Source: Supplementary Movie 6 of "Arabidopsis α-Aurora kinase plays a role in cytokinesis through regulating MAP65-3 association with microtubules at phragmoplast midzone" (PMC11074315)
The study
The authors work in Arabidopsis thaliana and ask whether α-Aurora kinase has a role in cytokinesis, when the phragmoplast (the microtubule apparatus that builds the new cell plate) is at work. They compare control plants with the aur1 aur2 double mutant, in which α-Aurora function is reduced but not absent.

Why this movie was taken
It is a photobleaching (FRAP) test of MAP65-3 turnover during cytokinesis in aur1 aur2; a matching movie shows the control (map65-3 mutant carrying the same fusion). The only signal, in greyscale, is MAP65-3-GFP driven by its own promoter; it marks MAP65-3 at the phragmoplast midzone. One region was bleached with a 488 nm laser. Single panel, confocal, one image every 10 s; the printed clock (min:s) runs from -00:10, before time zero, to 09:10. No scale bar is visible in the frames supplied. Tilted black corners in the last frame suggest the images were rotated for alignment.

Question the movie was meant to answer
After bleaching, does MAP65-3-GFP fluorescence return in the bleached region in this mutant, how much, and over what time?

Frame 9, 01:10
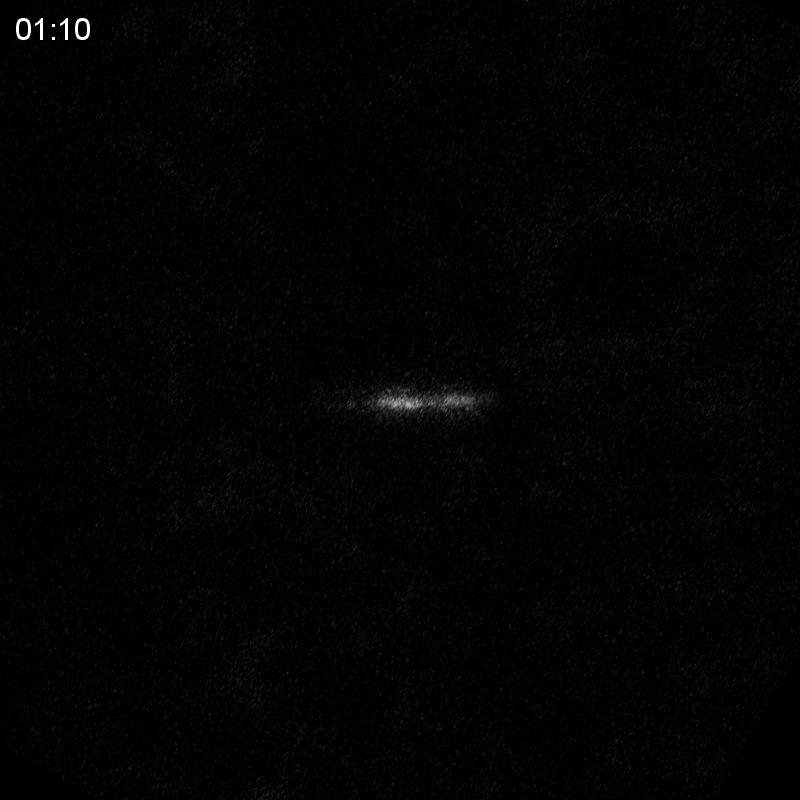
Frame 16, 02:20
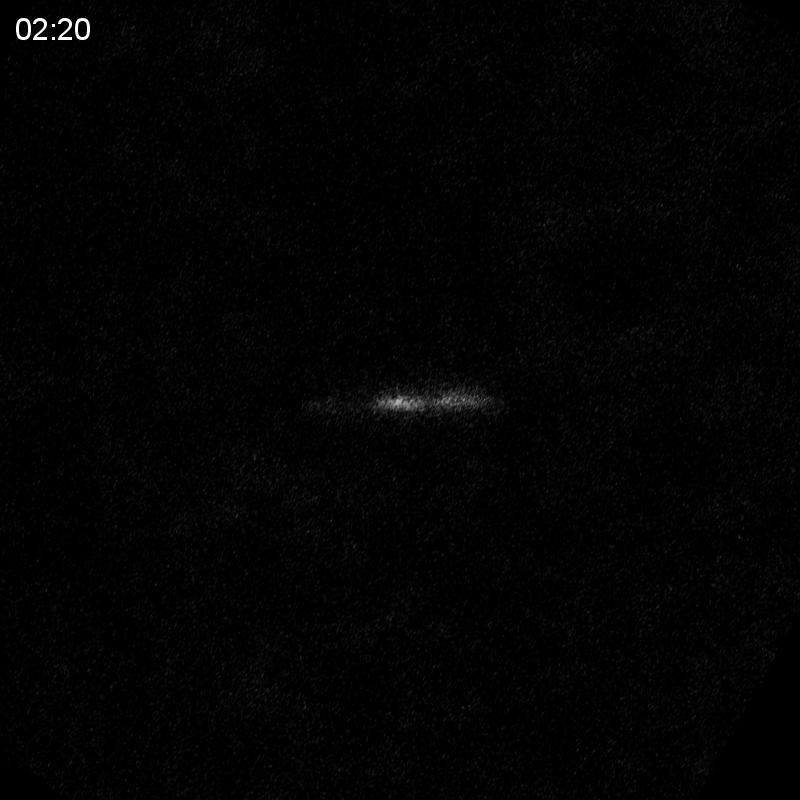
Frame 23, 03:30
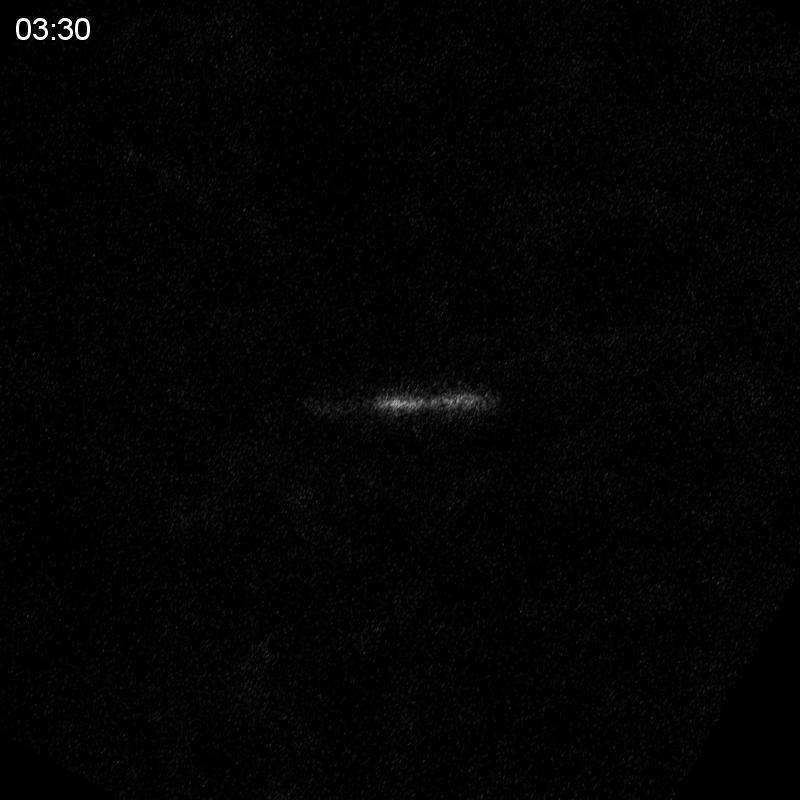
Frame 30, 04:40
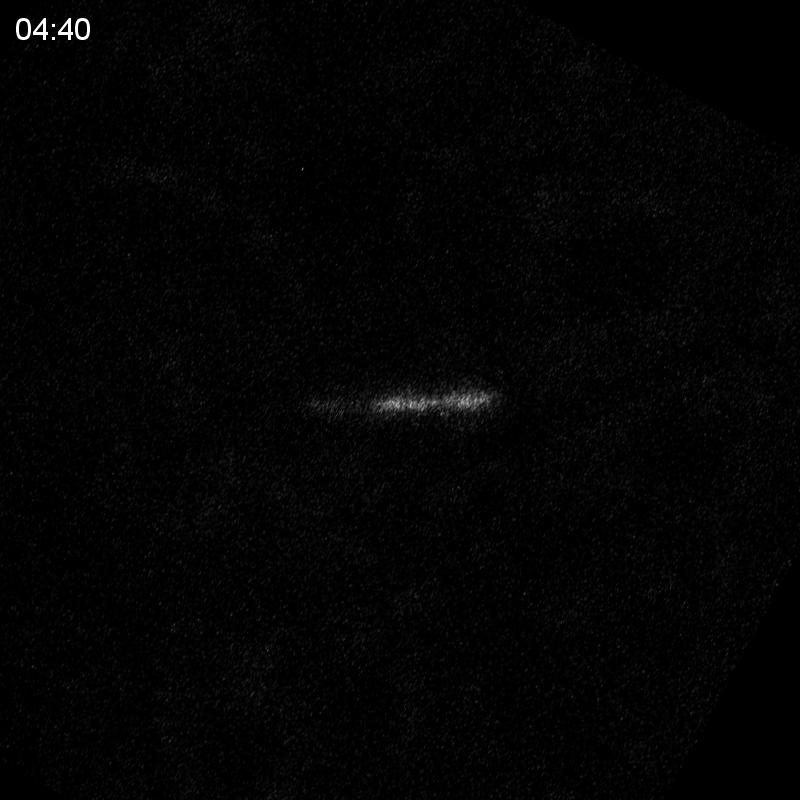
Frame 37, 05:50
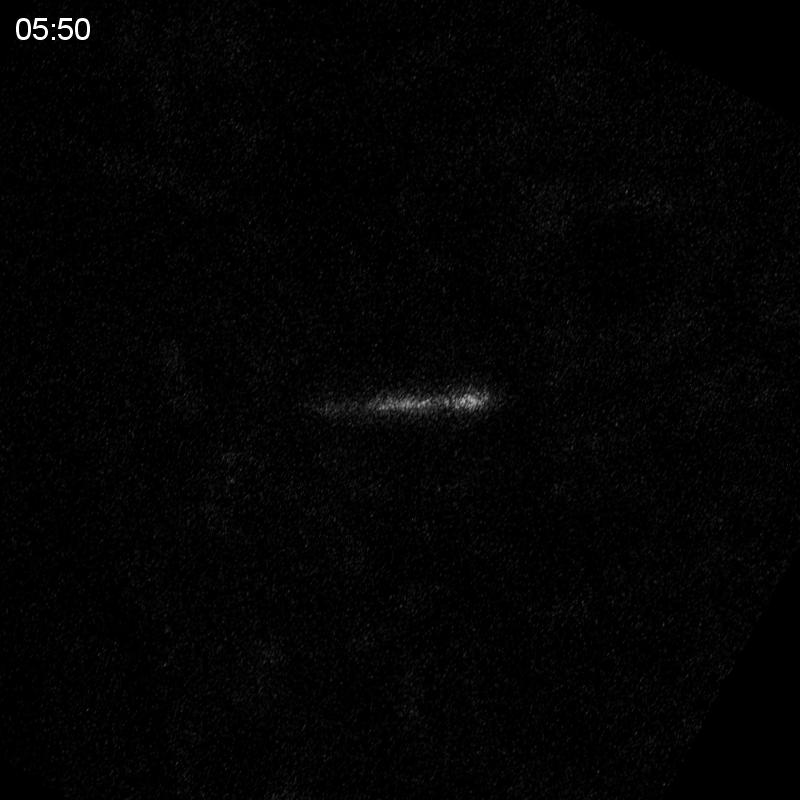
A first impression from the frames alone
MAP65-3 label returns first at the rim and lags in the bleached interior. Seen: the returning trace is stronger toward the phragmoplast edge than next to the unbleached midzone. By 07:00 the earlier measurements give about half of the loss regained in the outer part and under a third in the inner part. At 07:50 a distinct edge patch lies beyond a dark interior. Spread along the plate from bright neighbours would give the opposite gradient. Established: new microtubules are added at the phragmoplast rim. Inference: a single FRAP curve here mixes two populations, rim overlaps that load fresh MAP65-3 and older inner overlaps that hardly exchange it. True exchange on old overlaps in aur1 aur2 could then be slower than the averaged curve suggests, and much of the apparent recovery would be new assembly.

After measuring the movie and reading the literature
Rim-first recovery is small and seen once
In one mutant plant cell, the bleached rim of the division structure seemed to refill about twice as fast as the part behind it, but much of that comes from dividing by a rim that was dim to begin with, and the smaller excess left over did not appear in two comparison cells.

The evidence is one aur1 aur2 cell. There is no tubulin label, z-stack or second mutant FRAP movie, so the cause cannot be tested here, and the two comparison movies in which the rim can be measured came out against the finding.

The phragmoplast midzone widens while it works, adding microtubules at its rim and losing them at its centre. The first reader saw MAP65-3-GFP return at the bleached rim before the interior and proposed two populations: rim overlaps that load fresh protein and old overlaps that hardly exchange it.

In this cell a gradient is present. Divided by each strip's own loss, outer recovery is 1.97 times inner by 07:00-07:40. The outer strip, however, lies on the dim taper of the plate, so it had little to lose. In plain counts per pixel the ratio is 1.26, with an interval excluding 1 in five of eight time bins. Allowing the plate to grow by the five pixels seen at its unbleached end leaves 1.20-1.51, and by the last minute 1.09-1.38. A residual outer excess between about 02:20 and 05:40 survives every correction in a check. My first correction, which removed the late gradient, measured growth on the recovering end itself and was partly circular. 'First' is not shown: in the first two minutes the strips cannot be separated. The patch at 07:50 is a single aberrant frame.

The same outer/inner test gives ratios of 0.90-1.03 in the control and 0.86-1.10 in the non-phosphorylatable AA line: zero of two. The DD bleach spared the tip. The control's edge moved further than the mutant's with no gradient, so growth alone is not the explanation either; I withdraw my statement that the effect follows edge growth. A small, tapered denominator remains the best account of much of the difference, at about 60%.

Nearly inert inner overlaps are not supported: they gain from the first half minute and regain about a third or more of their loss. Net assembly may add to recovery, since the unbleached end also brightens, but the first minute shows exchange at the bleached end alone, and in AA the unbleached end dims.

The paper gives one half-time per cell from a box reaching past the plate edge. The authors concede in review that bleaching and ring expansion can be confused late. No rim-interior comparison appears in Fig. 4, Fig. 6, S4 or S7. The nearest result opened is human PRC1 turnover slowing as overlaps compact.

Verdict: largely a normalisation effect, with a small unreplicated residue. Several aur1 aur2 cells with tubulin and z-stacks would settle it.

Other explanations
1. Two populations, rim loading and nearly inert interior (about 10%). For: raw outer excess in 1 of 1 mutant cell. Against: the interior gains from the first 30 s and regains 0.31-0.39 of loss by the end, 0.38-0.57 when corrected; absent in 2 of 2 other testable movies.
2. Net new rim assembly on top of ordinary exchange (about 45%, compatible with the best explanation; contribution unmeasured). For: both ends move out; unbleached end gains 16-26k in frames 23-43, bleached end 15-23k. Against: in the first minute the bleached end gains 5.0k and the unbleached end 0.4k, so exchange occurs; the late right-end gain is one focal bright spot and later falls to 18k; in AA S12 the unbleached end lost signal while the bleached end gained.
3. Lateral spread from the bright border. Against: opposite gradient expected in S6. S12 is flat in halves, though its bins nearest the border are highest.
4. Shallow rim bleach in plane: against, depth is 0.94 at the rim and 0.74 inside. Supply from above or below: not testable.
5. Drift, rotation or focus: accounts for frame 49; a slow contribution is not excluded.

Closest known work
PMC11074315 (source, opened): same movie; averaged recovery, rim assembly as background; no spatial analysis.
PMC8500333 (opened), nearest FRAP result: human PRC1, the MAP65 homologue, exchanges more slowly as overlaps compact from anaphase to telophase. Same: overlap state can set exchange rate. Different: by time in human cells, not rim against centre.
PMC10355833 (opened): growing leading zone and disassembling lagging zone, MAP65-3 at the leading zone; no zone-split FRAP in the passages read.
PMC6747500 (opened): review, MAP65 release and turnover; no zone-resolved FRAP found. PMC6421500 (opened): no match to the FRAP terms.
PMC6616649, PMC9643714, PMC3578873: seen in search only, not opened.
Left as new: only an unreplicated 1.2-1.6-fold outer excess in one mutant cell.

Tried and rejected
My earlier reading that control S5 shows the effect more strongly and AA S12 shows the reverse: rejected by the matched outer/inner test; both are flat. S5's rim peak beyond its old edge is real but does not make the outer half recover a larger fraction.
Growth correction of 9-12 px taken from the bleached end: partly circular, replaced by the unbleached edge's 5 px move; the right edge at 25% of its local plateau moved 488 to 493-498, so 5-9 px was bracketed.
Free-shift fit: better than none (rms 35-69 against 89-129) but 15-26 px is too large. Strip half-times: too loose. Frame 49: outlier, not a copy (no match at or above 0.9). S13: not a rim test.
Literature searches found no zone-resolved MAP65 FRAP; open papers only.

